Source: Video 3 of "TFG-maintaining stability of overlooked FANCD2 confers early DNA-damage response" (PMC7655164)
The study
The authors compare two forms of the DNA-repair protein FANCD2, called V1 and V2, in cultured human cells damaged with ultraviolet-B (UVB) light, and test what the protein TFG does for V2. They use fluorescent fusion proteins, deletion mutants and TFG silencing.

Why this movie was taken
It is one of four live recordings testing short regions of the two proteins. U2OS cells with normal endogenous TFG were co-transfected with GFP-tagged mutant FANCD2-V2 lacking amino acids 1437-1442, a putative myristoylation site near its carboxyl end (green), and RFP-tagged wild-type TFG (red). A companion movie uses wild-type FANCD2-V2. Confocal imaging followed UVB (25 J/m2). Layout: green top left, red top right, merge bottom left, bottom right empty. There is no separate DNA marker. The interval is given as 30 min in the figure legend but 15 min in the methods; no clock or scale bar is visible in the frames supplied. The file has 420 frames but only about 19 distinct images.

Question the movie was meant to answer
After UVB, where in the cell are the mutant FANCD2-V2 and TFG signals, and do their location, intensity or any bright spots change over time?

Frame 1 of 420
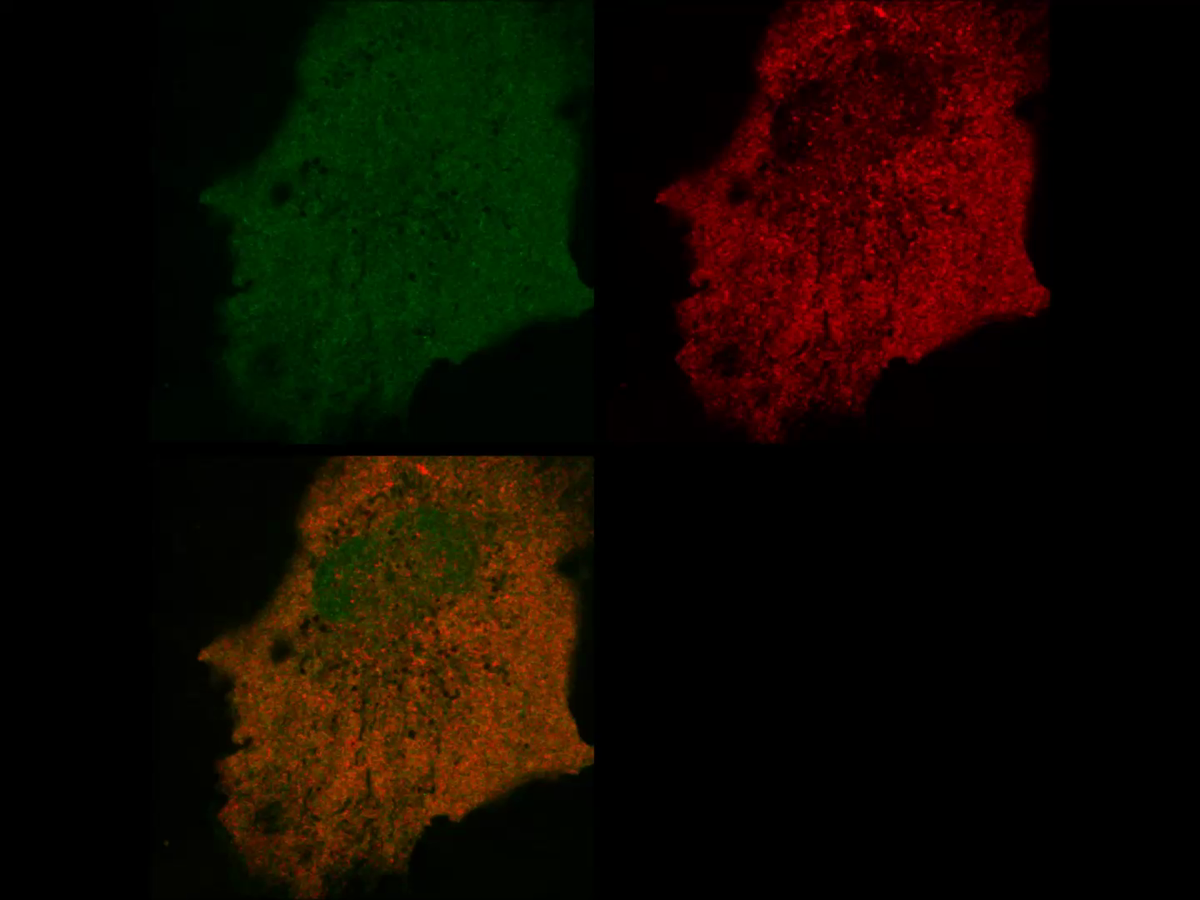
This is one well-spread U2OS osteosarcoma cell carrying two tagged proteins. FANCD2 works in the nucleus, where, from other work, DNA damage leads to its monoubiquitination with FANCI and its loading onto chromatin, often as foci. TFG is a cytoplasmic protein that self-assembles near ER exit sites and helps organise COPII traffic to the Golgi. The experiment asks whether FANCD2-V2 lacking residues 1437-1442, a putative lipid-attachment site, still behaves with TFG after UVB as the intact protein does.

At this first time point the mutant V2 is spread almost evenly through cytoplasm and nucleus, with only faint grain and no distinct nuclear foci. A fusion this large should not diffuse freely through nuclear pores, so its nuclear share probably reflects import, although freed GFP could contribute. TFG is finely granular through the cytoplasm and depleted from two adjoining rounded areas, probably a lobed nucleus or two nuclei; the few grains there may lie above or below it. The nuclear area stands out in the merge mainly because TFG is scarce, not because V2 is concentrated there. Both proteins are excluded from small round and elongated cytoplasmic gaps, probably vesicles and organelles such as mitochondria. Shared cytoplasm alone does not show binding.

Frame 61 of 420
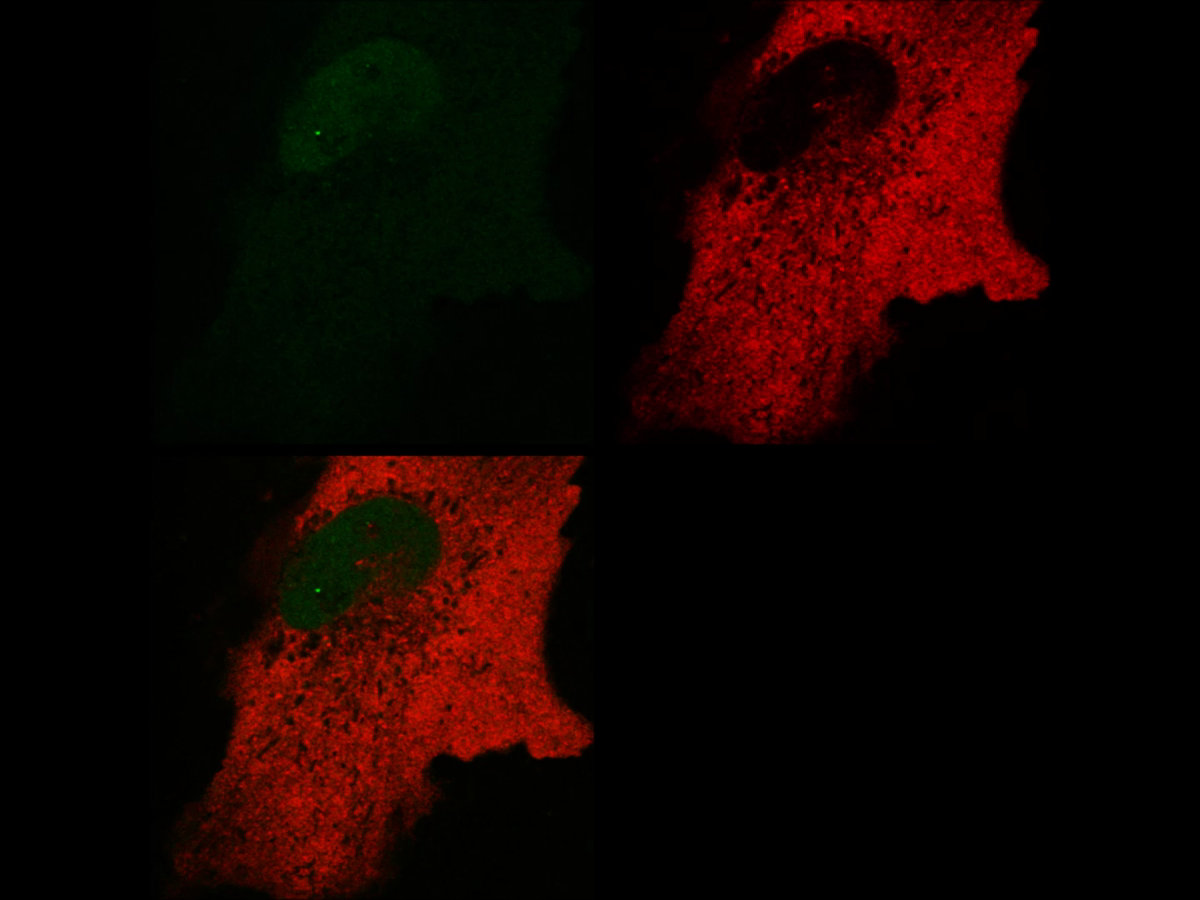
The mutant V2 is now about 2.5 times more concentrated in the nucleus than in the cytoplasm, from an even start, and a compact spot has formed or come into view beside a dark, nucleolus-like patch. Because the nucleus is small, most of the V2 in this optical plane is still cytoplasmic. Nuclear enrichment and two spots appear together within one sampling step, as nuclear V2 rises by about a quarter and cytoplasmic V2 falls by nearly half. The spot beside the dark patch then persists while V2 dims by half or more in both compartments. Losing residues 1437-1442 therefore does not keep this protein out of the nucleus, as expected if import depends on FANCD2's amino-terminal signal (PMC3836817). Import or nuclear retention could explain the shift, but a focal change probably contributes, since the nuclear edge and TFG's exclusion sharpen at the same step. The later dimming could be degradation or bleaching. The spot could be a repair focus or an aggregate.

TFG moves the other way: it brightens, becomes smoother and stays cytoplasmic, with grains in the nuclear cleft, so it does not visibly accompany V2. The cell meanwhile withdraws a side protrusion and elongates. The nucleus proves to be one indented body.

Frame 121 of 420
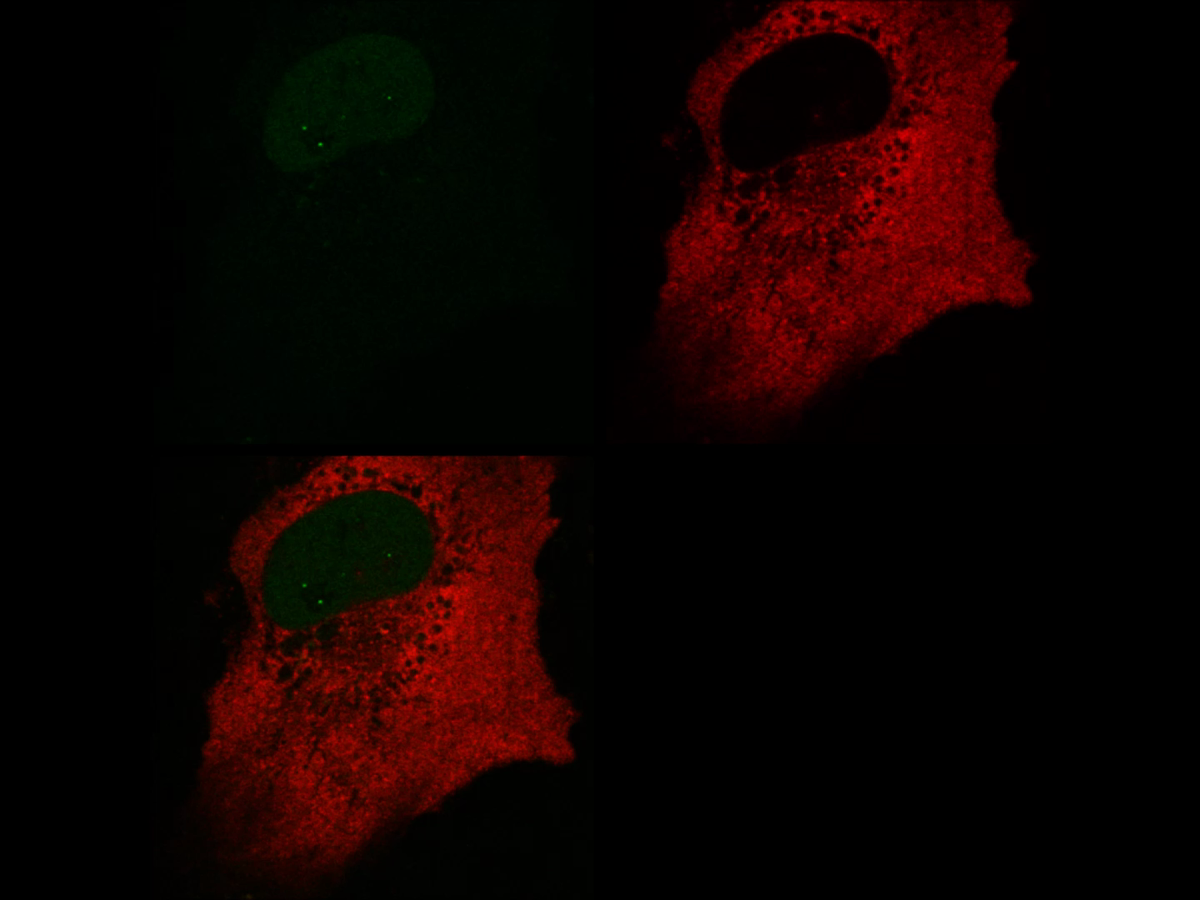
Mutant V2 is concentrating into a few nuclear spots while its diffuse pool keeps shrinking. The original spot persists but dims, a faint neighbour at the nucleolus-like patch brightens until it is the stronger of the pair, and a third appears toward the opposite end of the nucleus. The other early spot fades. Bleaching alone would not brighten a spot, so V2 is probably accumulating locally, although spots could also drift into focus. So few spots could be repair foci or other nuclear bodies; without a damage marker, aggregates remain possible.

TFG shows no matching spots and is now almost absent from the nuclear area, so the earlier grains there probably lay in the cleft or over the nucleus. Its brightening has not lasted: TFG dims after an initial plateau, perhaps through bleaching, turnover or focal change.

Round TFG-free compartments now crowd around the nucleus and a granular area beside it, probably the Golgi region. They may be swollen endosomes or lysosomes, consistent with stress but not specific to UVB. Small bodies with weak V2-channel signal also come into view in the cytoplasm just beneath the nucleus, perhaps V2 in degradative vesicles, though autofluorescence is possible. The cell withdraws its lower tip, and the nuclear indentation flattens.

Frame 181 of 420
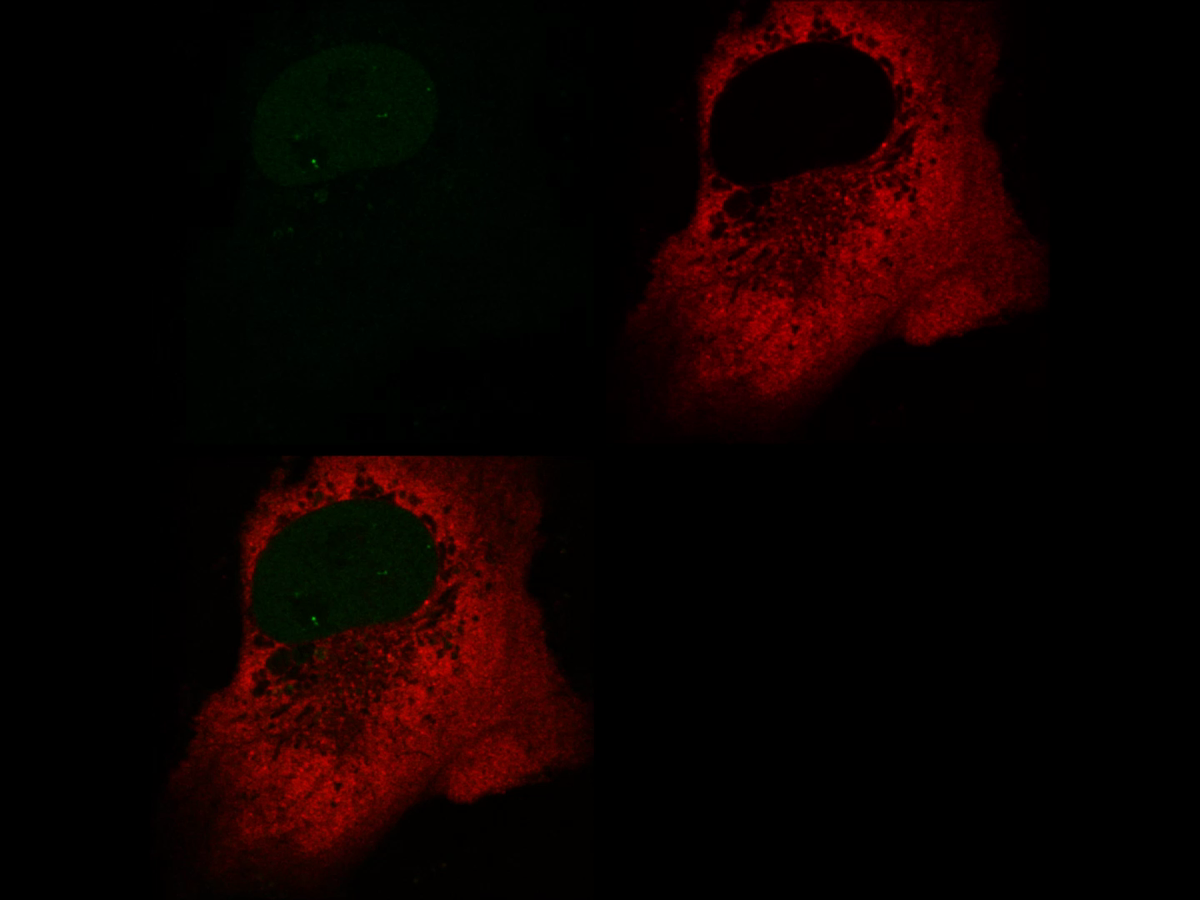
Mutant V2 keeps its few nuclear assemblies, but they are being remodelled rather than multiplying into a field of foci. The strongest spot, beside the nucleolus-like patch, first brightens further and then resolves into a close pair as its neighbour fades. The spot toward the opposite end becomes a short streak, then a doublet, and another appears at the nuclear rim. Splitting, fusion of small bodies or rotation could explain this, as could movement during the scan. Diffuse nuclear V2 dims slightly.

Outside the nucleus, the weak V2-channel bodies beneath it become clearer, and some are ring-like. They lie beside the largest TFG-free compartments rather than inside them. These bodies are probably endosomes or lysosomes, perhaps degrading the fusion, though autofluorescence is possible.

TFG stays cytoplasmic and matches none of the nuclear spots. A few TFG grains brighten beside the nuclear edge and in the probable Golgi region, perhaps assemblies near ER exit sites. Some TFG-free compartments enlarge, suggesting fusion or swelling. The nuclear outline broadens by about a fifth, perhaps by flattening, while the cell pushes out a lobe along its lower edge, so it remains motile.

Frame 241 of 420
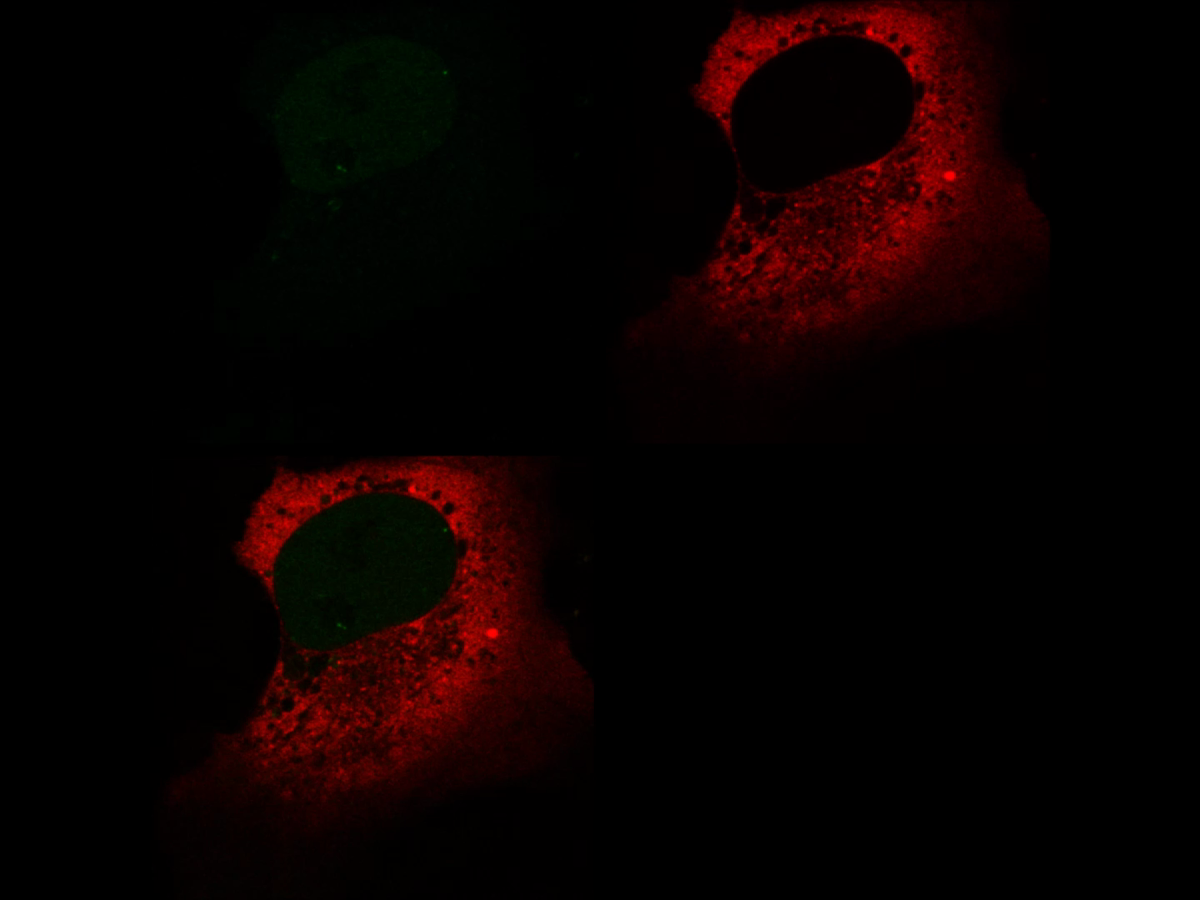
TFG is now gathering into a few larger cytoplasmic assemblies while the mutant V2 loses nuclear spots, so the two proteins still behave separately. Small TFG grains brighten first in and beside the probable Golgi region. One conspicuous body then stands out to the side of the nucleus, with a smaller one at the upper nuclear edge. Overexpressed TFG in HeLa cells starts dispersed, condenses into foci, and these grow and fuse (PMC12009431), so coalescence is plausible here, though stress or drift into focus could also produce these bodies. None contains visible V2.

V2's spot toward the opposite end of the nucleus fades. The assembly by the nucleolus-like patch first holds its brightness as one point with a short tail, then dims sharply into a pair, while the rim spot persists. Diffuse nuclear V2 also falls, so bleaching or turnover probably contributes, and there is no spreading focus response.

The cell retracts beside the nucleus, leaving a concave edge close to the nuclear envelope, as contraction between adhesions would. TFG fades at the lower periphery, probably because the cytoplasm there is thinning into a lamella, although focus may contribute.

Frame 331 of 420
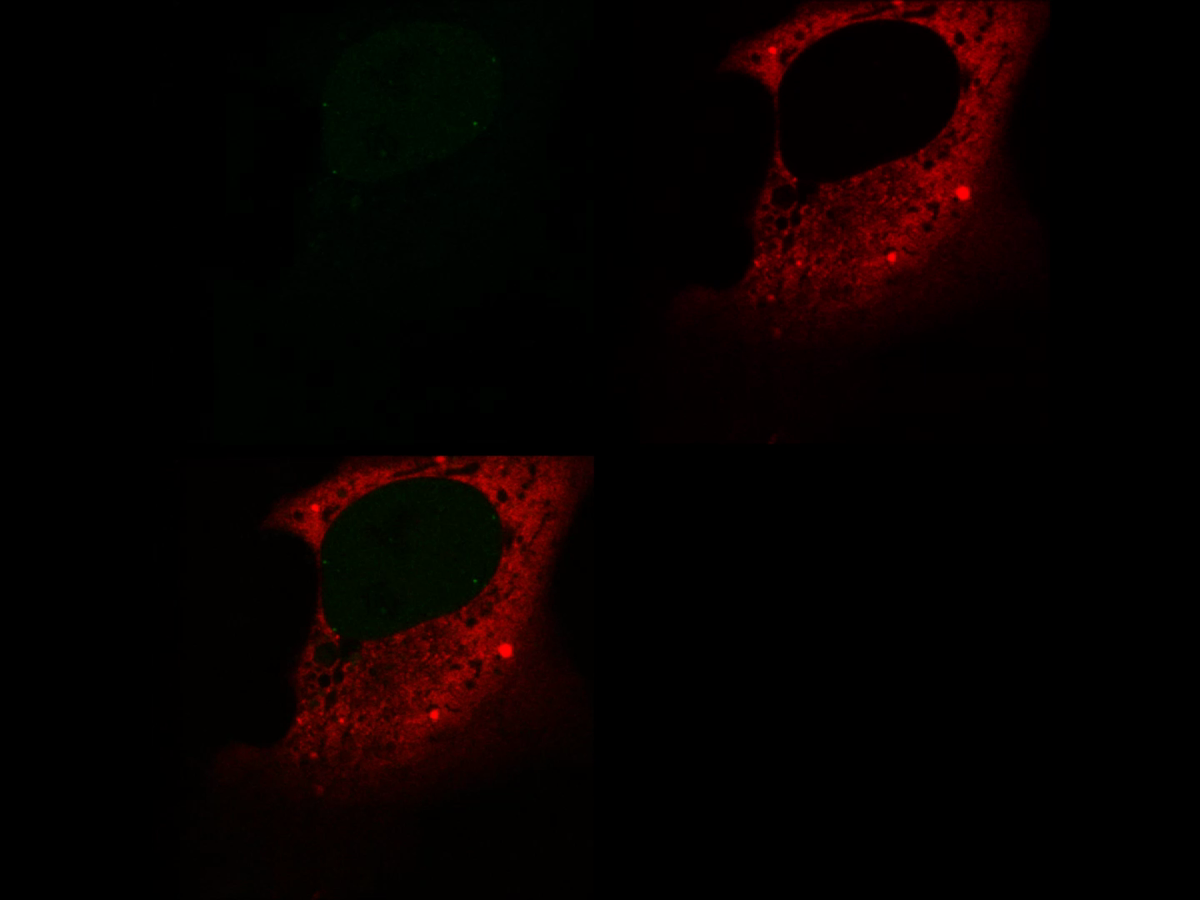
TFG keeps condensing into larger cytoplasmic bodies. The main one beside the nucleus rounds up and grows steadily, by roughly four-fifths in area. A second large body is now conspicuous beyond the probable Golgi region, and smaller ones dot the cell's retracting side and the cytoplasm above the nucleus. This sustained growth makes drift into focus a weaker explanation and favours coalescence or recruitment, perhaps encouraged by overexpression or stress. None of these bodies contains visible V2.

Mutant V2 loses its long-lived spot beside the nucleolus-like patch, which first appears single and then nearly vanishes. The remaining points lie mostly near the nuclear rim, where a new one first becomes prominent on the side away from the retraction and others strengthen on the opposite side. Assemblies may be dispersing and re-forming, or a tilt or focal change may be altering which ones are seen. Turning within the plane is unlikely, because an older rim spot keeps its place on the nucleus. Diffuse V2 dims further.

The cell's concave edge advances, its upper protrusion narrows, and the nucleus shifts away, probably through actomyosin contraction. The nucleus moves relative to the main TFG body, so stage drift alone cannot explain this. A TFG-free compartment beneath it becomes larger and rounder, perhaps by vacuole fusion.

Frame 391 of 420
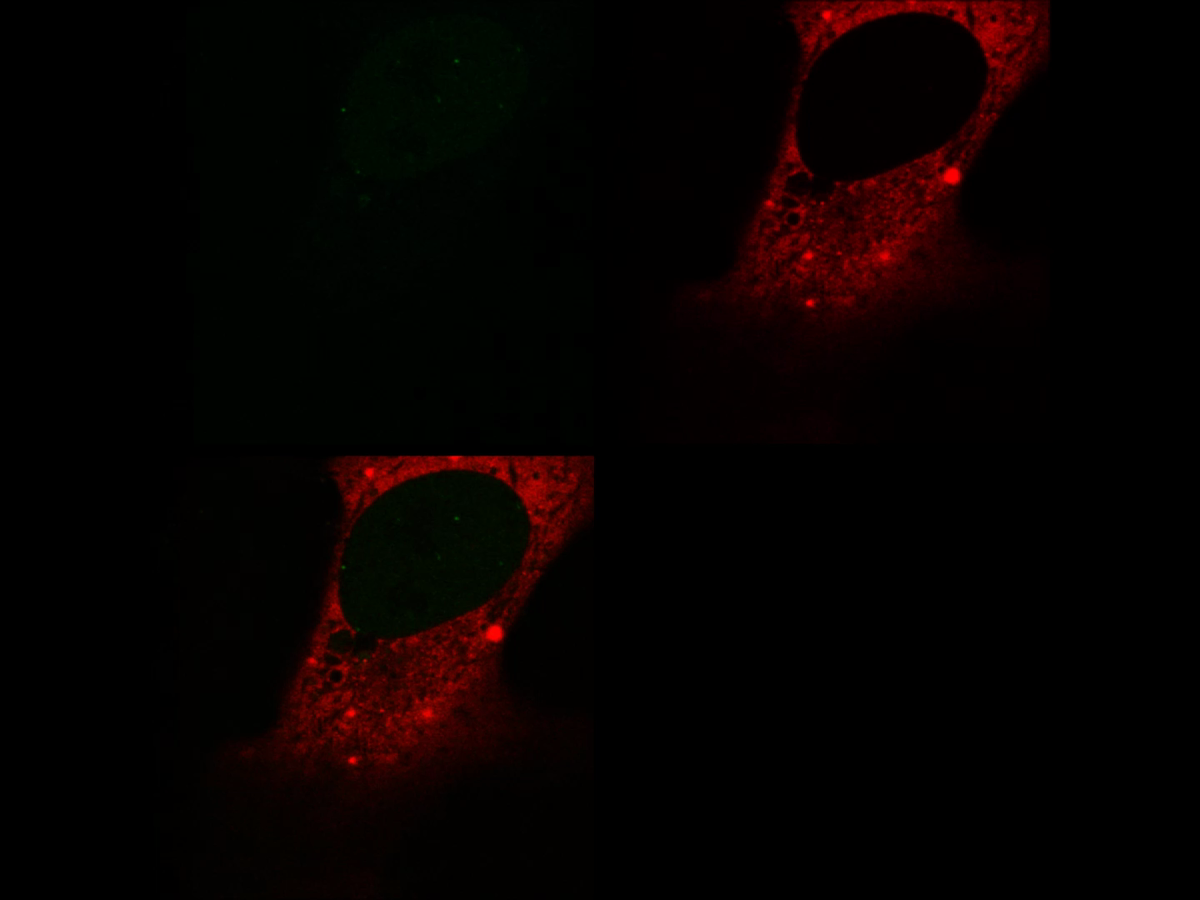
The cell is now pulling in its opposite flank. The protrusion above the earlier concavity withdraws, that side straightens, and a new concave edge forms on the other side until it reaches the main TFG body. The cytoplasm narrows around the nucleus, probably through actomyosin contraction between remaining adhesions.

TFG remains cytoplasmic. Its main body keeps growing, by nearly half in area, and the nucleus comes closer to it. The second body enlarges, then looks dimmer and more diffuse, while others become conspicuous nearby. Some TFG assemblies may therefore move, exchange material or disperse rather than only grow, although focus could change their appearance.

Mutant V2 gains one distinct point and a fainter one inside the nucleus, while a formerly bright point near the rim fades. The recognisable spots keep their relative arrangement, turning together by only about 5°, so large nuclear rotation is unlikely over this interval and attachment to chromatin or another nuclear structure is plausible. Diffuse V2 stays weak, with no widespread focus response or visible V2 in TFG bodies.

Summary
FANCD2 acts on damaged DNA in the nucleus, while TFG self-assembles in the cytoplasm, where it supports ER-to-Golgi traffic. Times are approximate: the file holds 13 distinct images, one per 30 frames, with one held for two slots (frames 271–330), spaced here at 15 or 30 minutes per slot. At the start, this U2OS cell holds mutant V2 evenly in nucleus and cytoplasm, with TFG mostly cytoplasmic. By frame 61 (0.5 or 1 h), V2 is about 2.5 times more concentrated in the nucleus and forms spots, although most of the V2 in the plane is still cytoplasmic. By frame 121 (1 or 2 h) there are three distinct spots, and they are rearranged by frame 181 (1.5 or 3 h). Diffuse V2 keeps fading, through turnover, bleaching or both. The same channel fades in all five other recordings of the study, so the fading is not particular to this mutant.

TFG brightens, then dims. From frame 241 (2 or 4 h) it gathers into large cytoplasmic bodies, the main one growing about 2.6-fold in area by frame 391 (about 3–3.25 or 6–6.5 h). Meanwhile the cell retracts one flank and then the other, and round TFG-free compartments crowd below the nucleus. The cell shows contraction and probable stress, but no fragmentation.

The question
Partly answered. Mutant V2 changes from diffuse (frame 1) to more concentrated in the nucleus, with its first spots (frame 61), then keeps a few changing spots (frames 121–391) while its diffuse signal falls. TFG stays cytoplasmic, clears from the nuclear area, and forms growing bodies (frames 241–391). No large TFG body visibly contains V2 and no nuclear V2 spot visibly contains TFG, so lasting co-assembly is not seen. Early overlap in diffuse cytoplasm (frame 1) cannot show binding or its absence. The movie cannot show whether losing residues 1437–1442 causes this separation, or whether UVB does: that needs a matched comparison with the wild-type companion, unirradiated controls and more cells. Focal change, bleaching and the uncertain interval also limit it.

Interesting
First, TFG forms rounded bodies as the cell contracts (frames 241–391). They could be condensates, aggregates or altered ER exit sites. Overexpressed TFG alone condenses into growing, fusing foci in HeLa cells (PMC12009431), and rounded cytoplasmic bodies also appear in the partner-protein channel of three other recordings, so neither UVB nor this mutant need be the cause. I am confident they form, but unsure of their nature. FRAP, SEC31 and ubiquitin staining, and tagging endogenous TFG without UVB would help.

Second, round TFG-free compartments enlarge beneath the nucleus, and small, sometimes ring-like bodies with weak V2-channel signal lie beside the largest ones (frames 91–391). They could be endosomes or lysosomes, the smaller ones perhaps degrading the fusion. The compartments are clear, but the V2 content of the bodies is uncertain because of autofluorescence. LAMP1 labelling, lysosomal inhibition and untransfected cells would test this.

Third, the nuclear cross-section enlarges by about two-fifths as the cell narrows (frames 121–391), while V2 spots shift from beside a nucleolus-like patch toward the rim, with a few new points inside. The nucleus might swell or flatten, and V2 might mark different sites. My confidence in the cause is low, since one focal plane could mislead. Z-stacks with DNA, lamin, nucleolar and γH2AX markers would distinguish these.

